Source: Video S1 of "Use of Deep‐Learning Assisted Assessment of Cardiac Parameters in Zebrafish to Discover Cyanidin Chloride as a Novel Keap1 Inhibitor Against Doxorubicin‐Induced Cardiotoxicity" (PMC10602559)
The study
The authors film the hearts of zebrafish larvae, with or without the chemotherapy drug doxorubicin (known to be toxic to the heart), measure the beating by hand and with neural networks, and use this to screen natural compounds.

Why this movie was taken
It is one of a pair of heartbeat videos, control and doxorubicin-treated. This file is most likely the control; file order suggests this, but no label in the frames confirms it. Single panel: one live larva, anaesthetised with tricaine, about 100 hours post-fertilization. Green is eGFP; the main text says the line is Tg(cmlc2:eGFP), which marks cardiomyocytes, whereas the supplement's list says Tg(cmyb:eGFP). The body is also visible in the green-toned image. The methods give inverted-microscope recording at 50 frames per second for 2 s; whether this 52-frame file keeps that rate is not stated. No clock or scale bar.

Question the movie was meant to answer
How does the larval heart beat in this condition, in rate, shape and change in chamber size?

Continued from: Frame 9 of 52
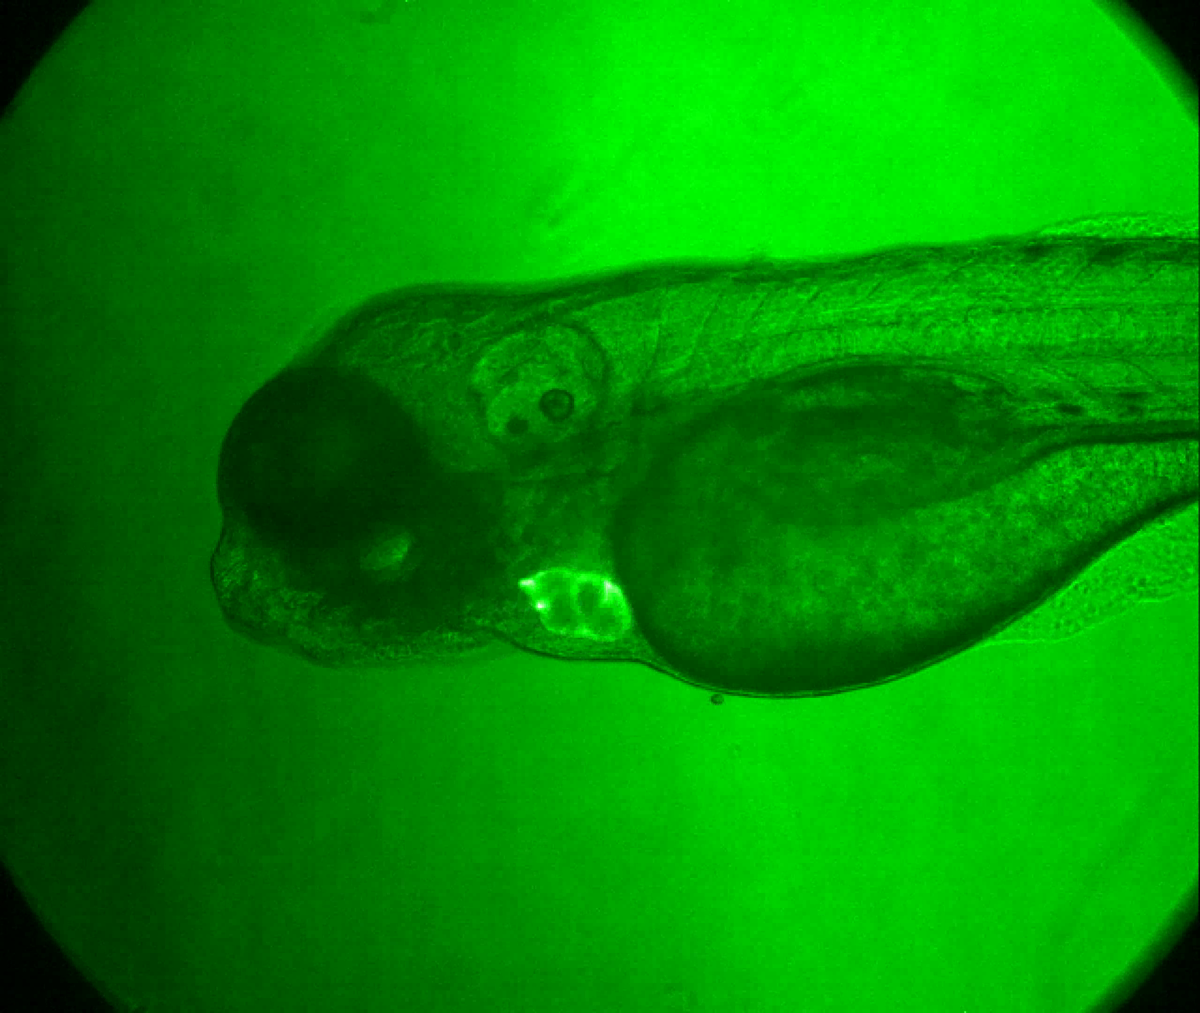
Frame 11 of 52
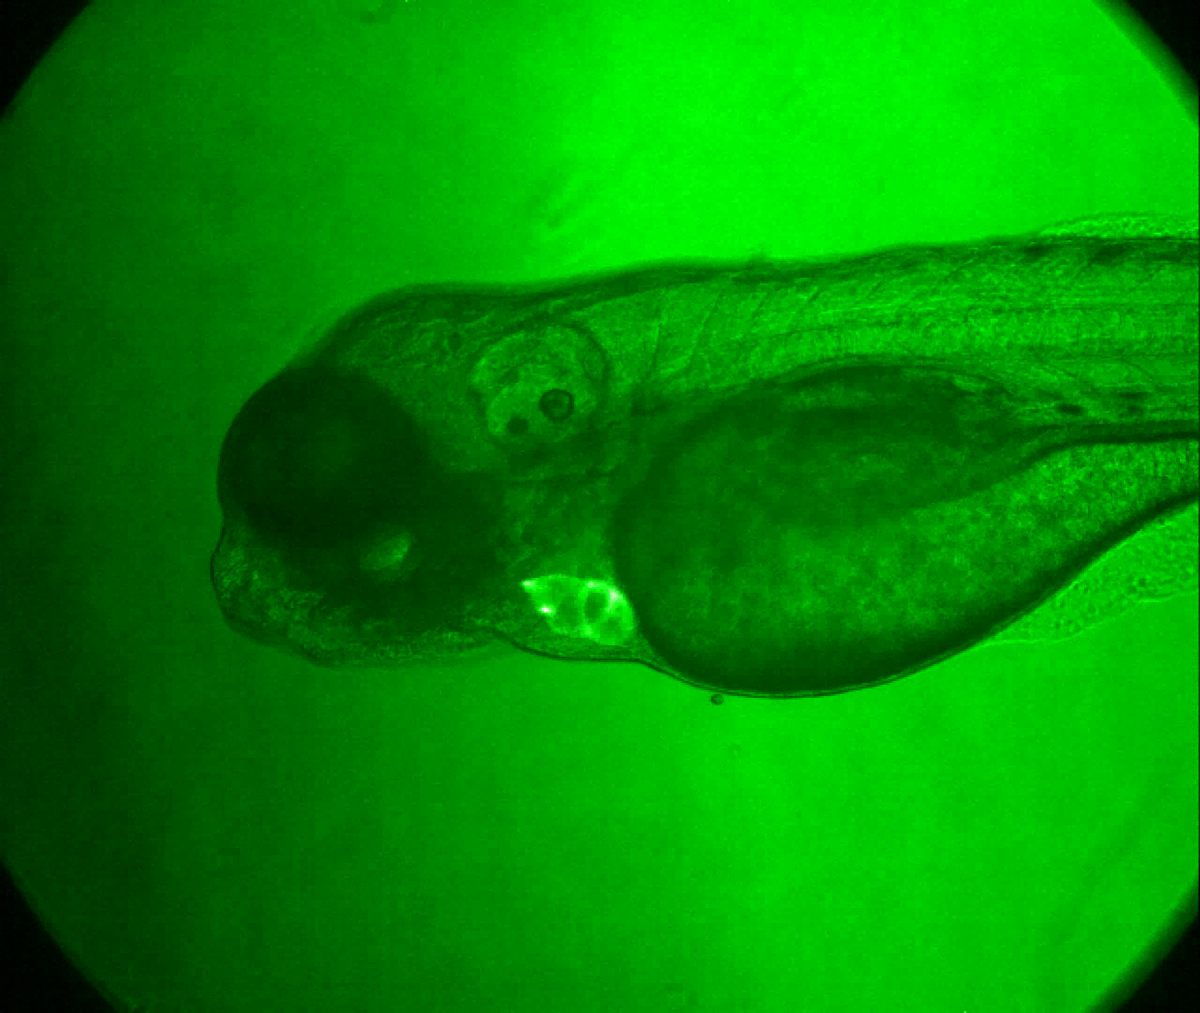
The head-side chamber, most likely the ventricle, has begun to contract while the yolk-side part, by position probably the atrium, stays nearly full. The ventricle's bulging upper wall flattens, its head-side wall draws toward the yolk, and its lumen becomes smaller and less distinct. The head-side part loses about a sixth of its area. The narrow head-side tip, probably near the outflow tract, has moved only slightly yolkward. The yolk-side part loses only about 3%: its lower and yolk-facing walls move further out, but its upper wall sinks and the dark space along its lower side starts to fade. It is displaced toward the yolk and pericardial floor rather than visibly filling further.

Calcium is probably rising in the ventricular cardiomyocytes, whose shortening would eject blood headward; ejection is inferred because blood flow is not resolved. Frame 9 was therefore probably near full ventricular filling. The contracting ventricle may be pushing or pulling the junction yolkward, or the whole heart may be tilting, so neither the yolk-side outline nor its dark, rounded lumen is a reliable measure of atrial volume.

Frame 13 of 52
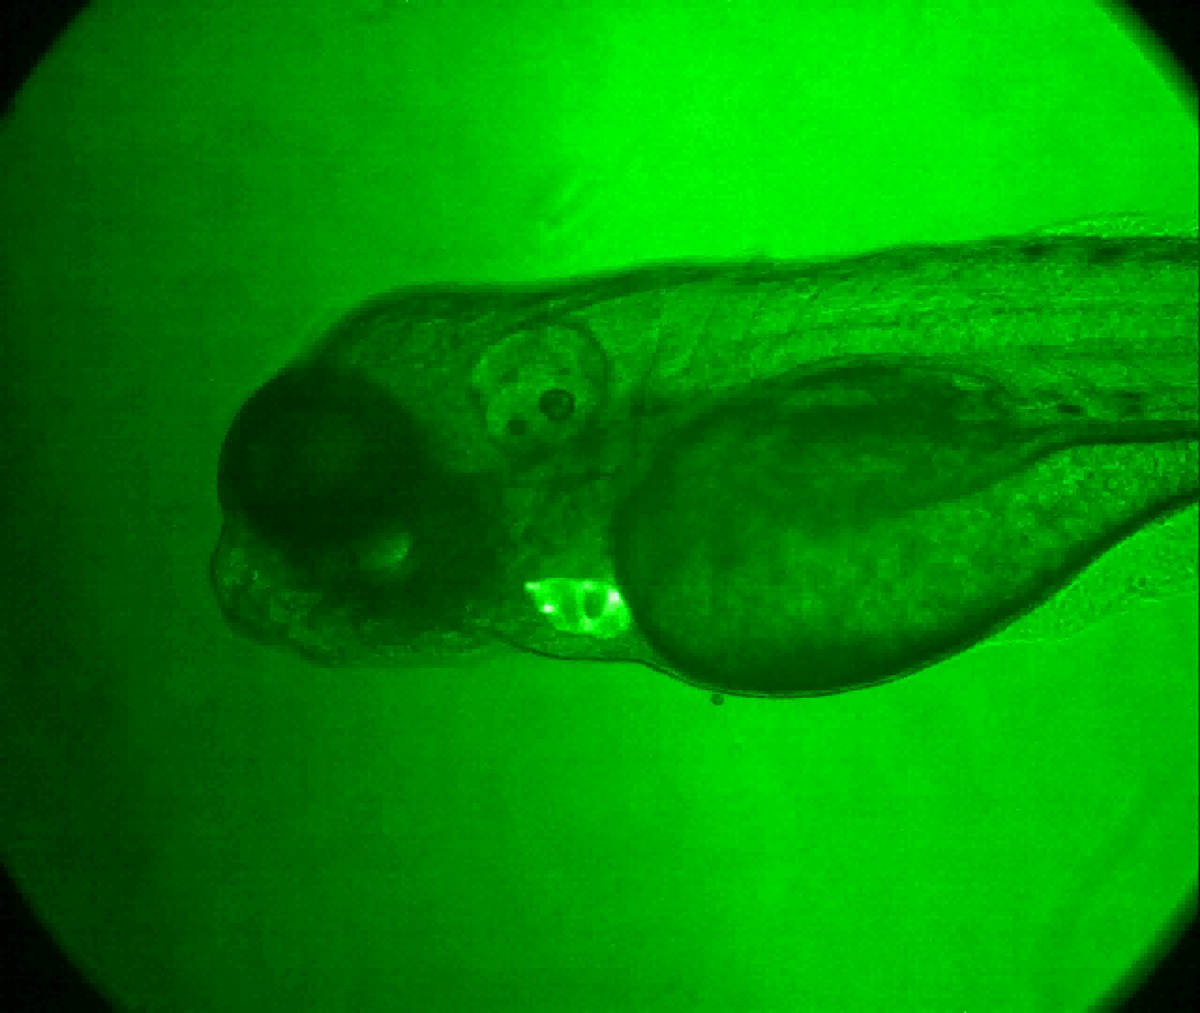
The ventricle keeps contracting, and the yolk-side part of the heart is now shrinking by a similar share, about 15%. The ventricle's upper wall is pulled almost straight, its tip draws slightly toward the yolk, and its lumen closes to a narrow upright band. On the yolk side, the lower wall rises off the pericardial floor, the dark space along it largely disappears, and the rounded lumen narrows. The eGFP-bearing wall also looks denser, as expected when shortening cardiomyocytes thicken and crowd together.

An atrium should normally refill while the ventricle ejects, so shrinkage of both parts argues against simple alternation of the two visible parts. The yolk-side outline may include overlapping ventricular wall, or the contracting ventricle may be rotating the atrium out of view.

The heart has returned to its shape at frame 4, so one cycle takes about 9 frames. At 50 frames per second that would be about 180 ms, implausibly fast for an anaesthetised larva. If the 52 frames span the stated 2 s, a beat lasts roughly 350 ms, about 170 per minute, which is plausible at this age.

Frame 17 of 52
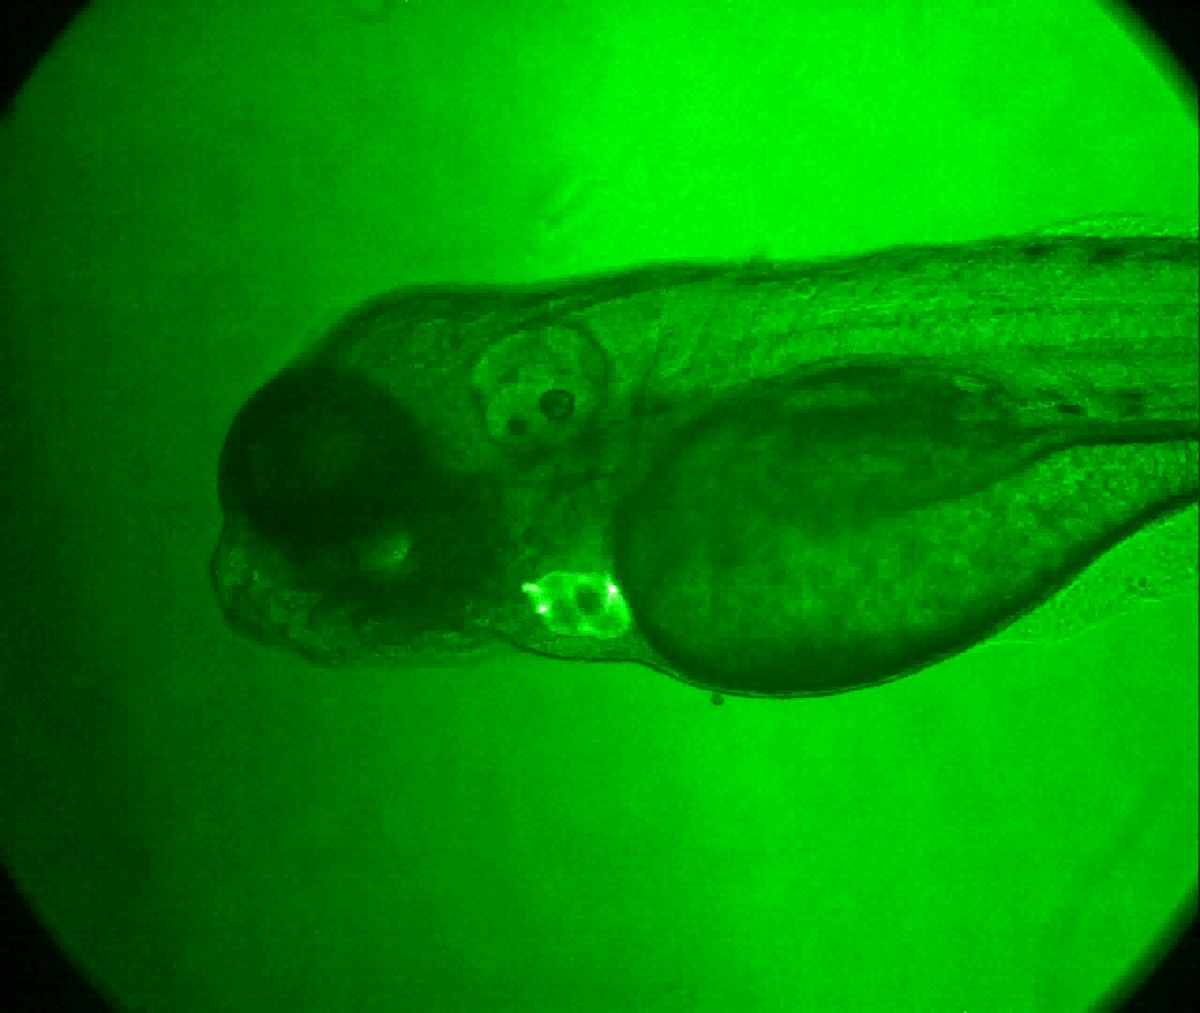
The ventricle is refilling, so a new beat has begun. For the first two steps the heart stays compact, with the yolk-side wall easing headward. The ventricle then rounds in frame 16, as its flattened upper wall bulges and grooves reappear at the presumed atrioventricular junction. Over the last step both parts open together: the head-side part gains about 13% and the yolk-side part about 19%, while the rounded yolk-side lumen widens abruptly.

The order seen in the previous beat therefore repeats: slow yolk-side retraction, a small ventricular rounding, then rapid enlargement of the whole heart. Atrial emptying into relaxed ventricular muscle may start the filling, but it cannot produce the joint expansion alone. Elastic recoil, early venous refilling of the atrium and rotation probably contribute, and the rounded lumen remains a poor measure of atrial volume.

The grooved, rounding stage of frame 7 recurs at frame 16, supporting the cycle of about 9 frames.

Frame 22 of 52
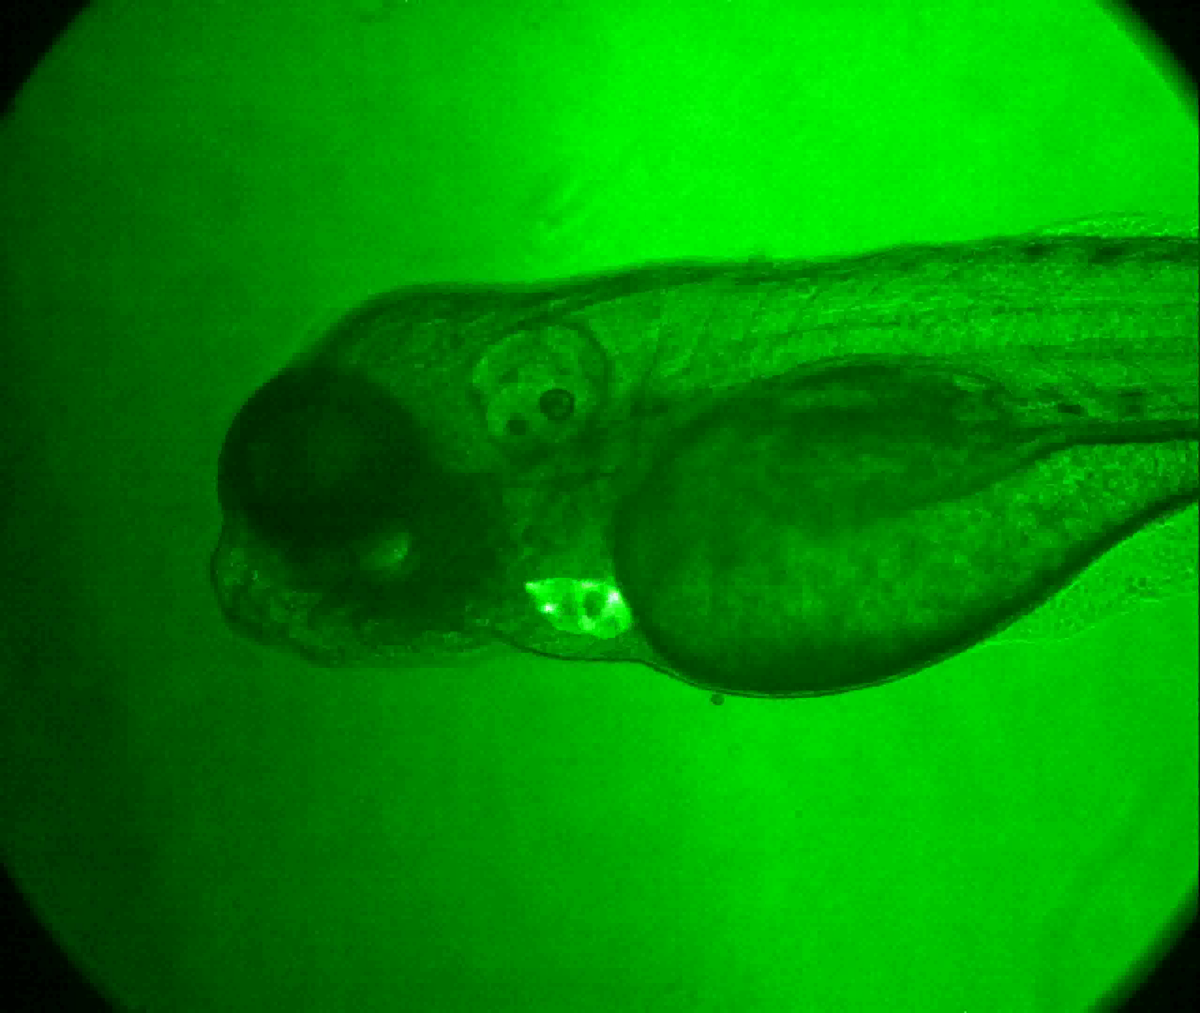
The heart has completed another filling phase and ventricular stroke. The ventricle reaches its widest around frames 18–19, as the yolk-side part also extends toward the pericardial floor. Its upper wall then flattens, while the yolk-side part stays broad until about frame 20. By frame 22 the ventricle is a compact wedge with a dim, narrow lumen, its head-side tip drawn slightly yolkward.

Delayed excitation has probably raised calcium in the ventricular cardiomyocytes, whose shortening thickens the wall, as the denser eGFP suggests, and ejects blood, though flow is not resolved. The wall between the lumens and the yolk-side lumen also shift yolkward. The contracting ventricle may be pulling the atrioventricular junction along, although rotation remains possible.

The yolk-side part retracts later and less, but it does retract during the stroke: from its fullest it loses about a sixth of its area by frame 22, when the head-side part has lost about 30%. An atrium refilling during ventricular ejection should not do this, so overlapping ventricular muscle or twisting probably affects its outline. This stage matches frame 13, supporting a regular cycle of about 9 frames.

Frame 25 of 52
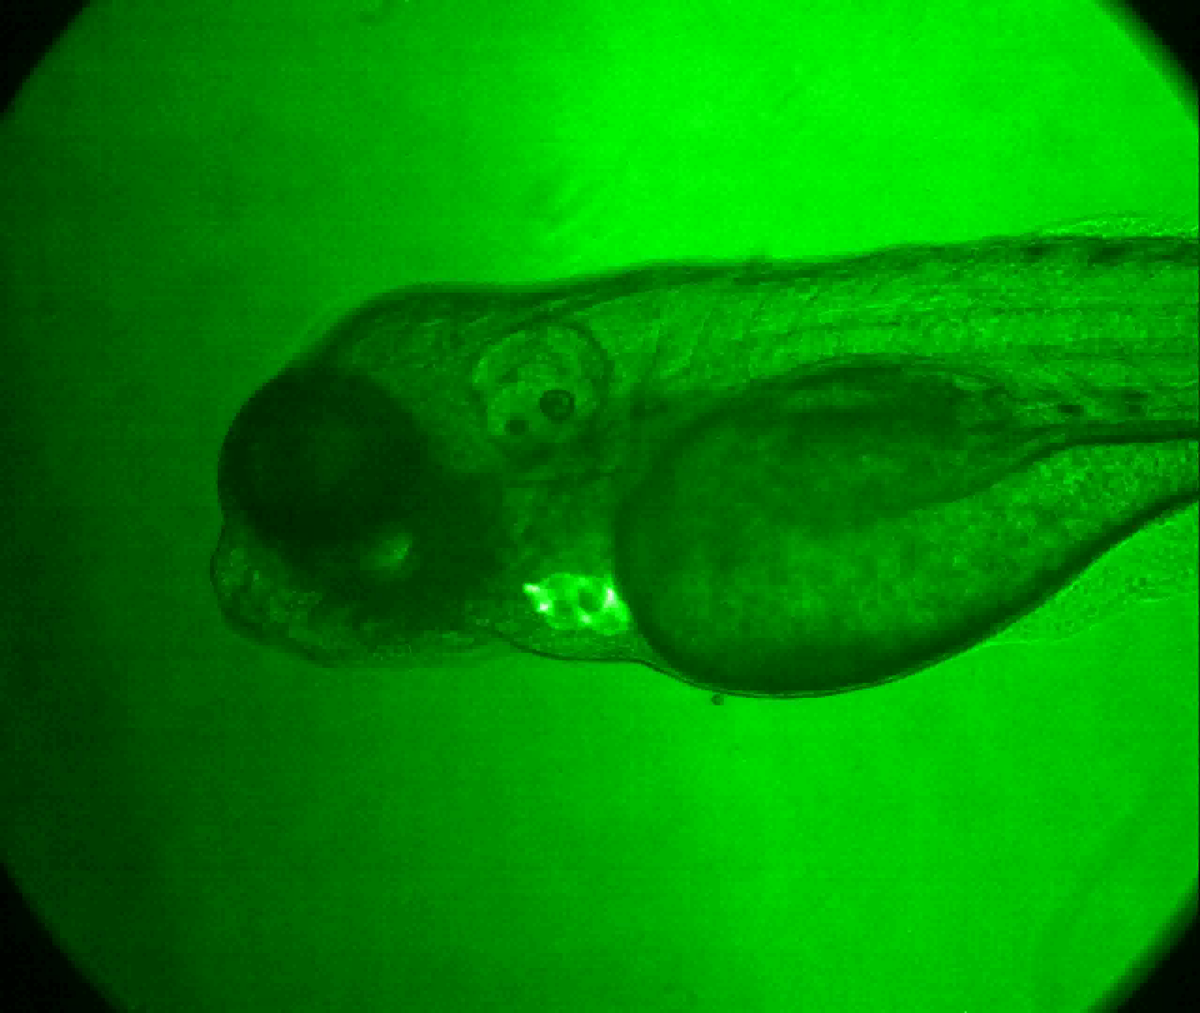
The heart is starting its next filling phase: the ventricle is relaxing and taking in blood just after the yolk-side part, probably atrium, has retracted. The yolk-side lower wall rises off the pericardial floor mainly by frame 23, and the ventricle stays compact through frames 23 and 24. Over the last step the ventricle's flat upper wall bulges out and its lumen becomes rounder, and the grooves at the presumed atrioventricular junction deepen.

As ventricular cardiomyocytes clear calcium, their wall probably recoils and yields to atrial blood. The junction and the rounded yolk-side lumen again move headward, so the lumen is being carried along more than emptied, and some rotation remains possible.

This grooved stage has now appeared near frames 7, 16 and 25. The 9-frame cycle is therefore regular to within about a frame, with one yolk-side retraction per ventricular filling. That fits steady pacemaker firing with no dropped ventricular beat so far. One-to-one atrioventricular conduction is likely, but an independent atrial beat is not resolved.

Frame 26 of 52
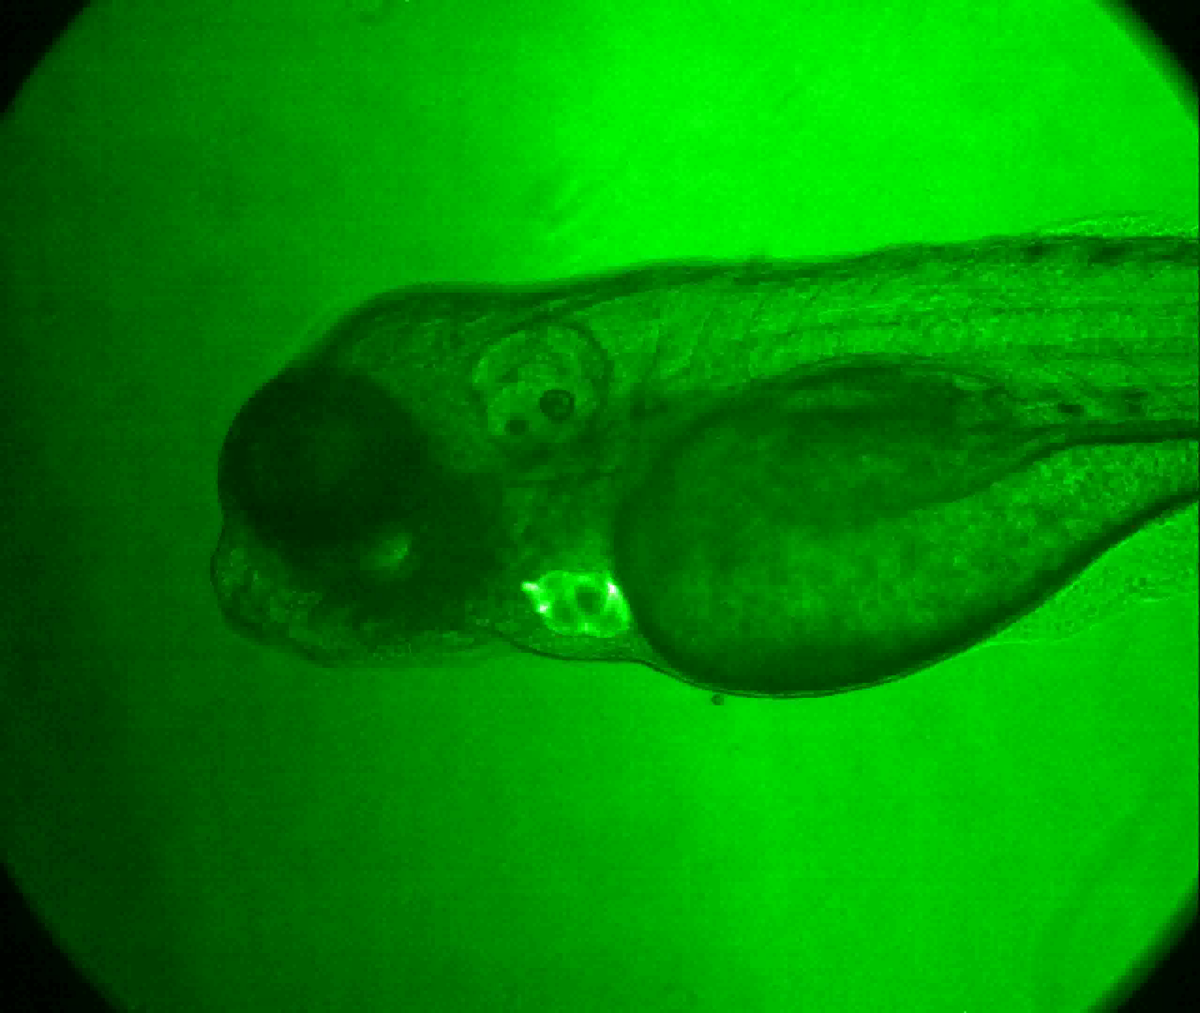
The ventricle is in its rapid filling phase, and the yolk-side part, probably atrium, has already stopped shortening and begun to reopen. Within this single step the ventricle's upper wall bulges further, its tip moves headward and its lower wall drops toward the pericardial floor. The lower yolk-side wall drops with it, and the groove at the presumed atrioventricular junction flattens. The dense eGFP knot there spreads into a thinner rim, as expected if relaxing cardiomyocytes are being stretched, though a focus shift could contribute.

Because both parts enlarge together, atrial emptying alone cannot account for this step. Elastic recoil of the ventricle and early venous refilling of the atrium probably add to it, as may rotation. The rounded yolk-side lumen also widens, which again argues against its being a simple measure of atrial volume.

The abrupt expansion matches frame 17, nine frames earlier, so the rhythm remains regular.

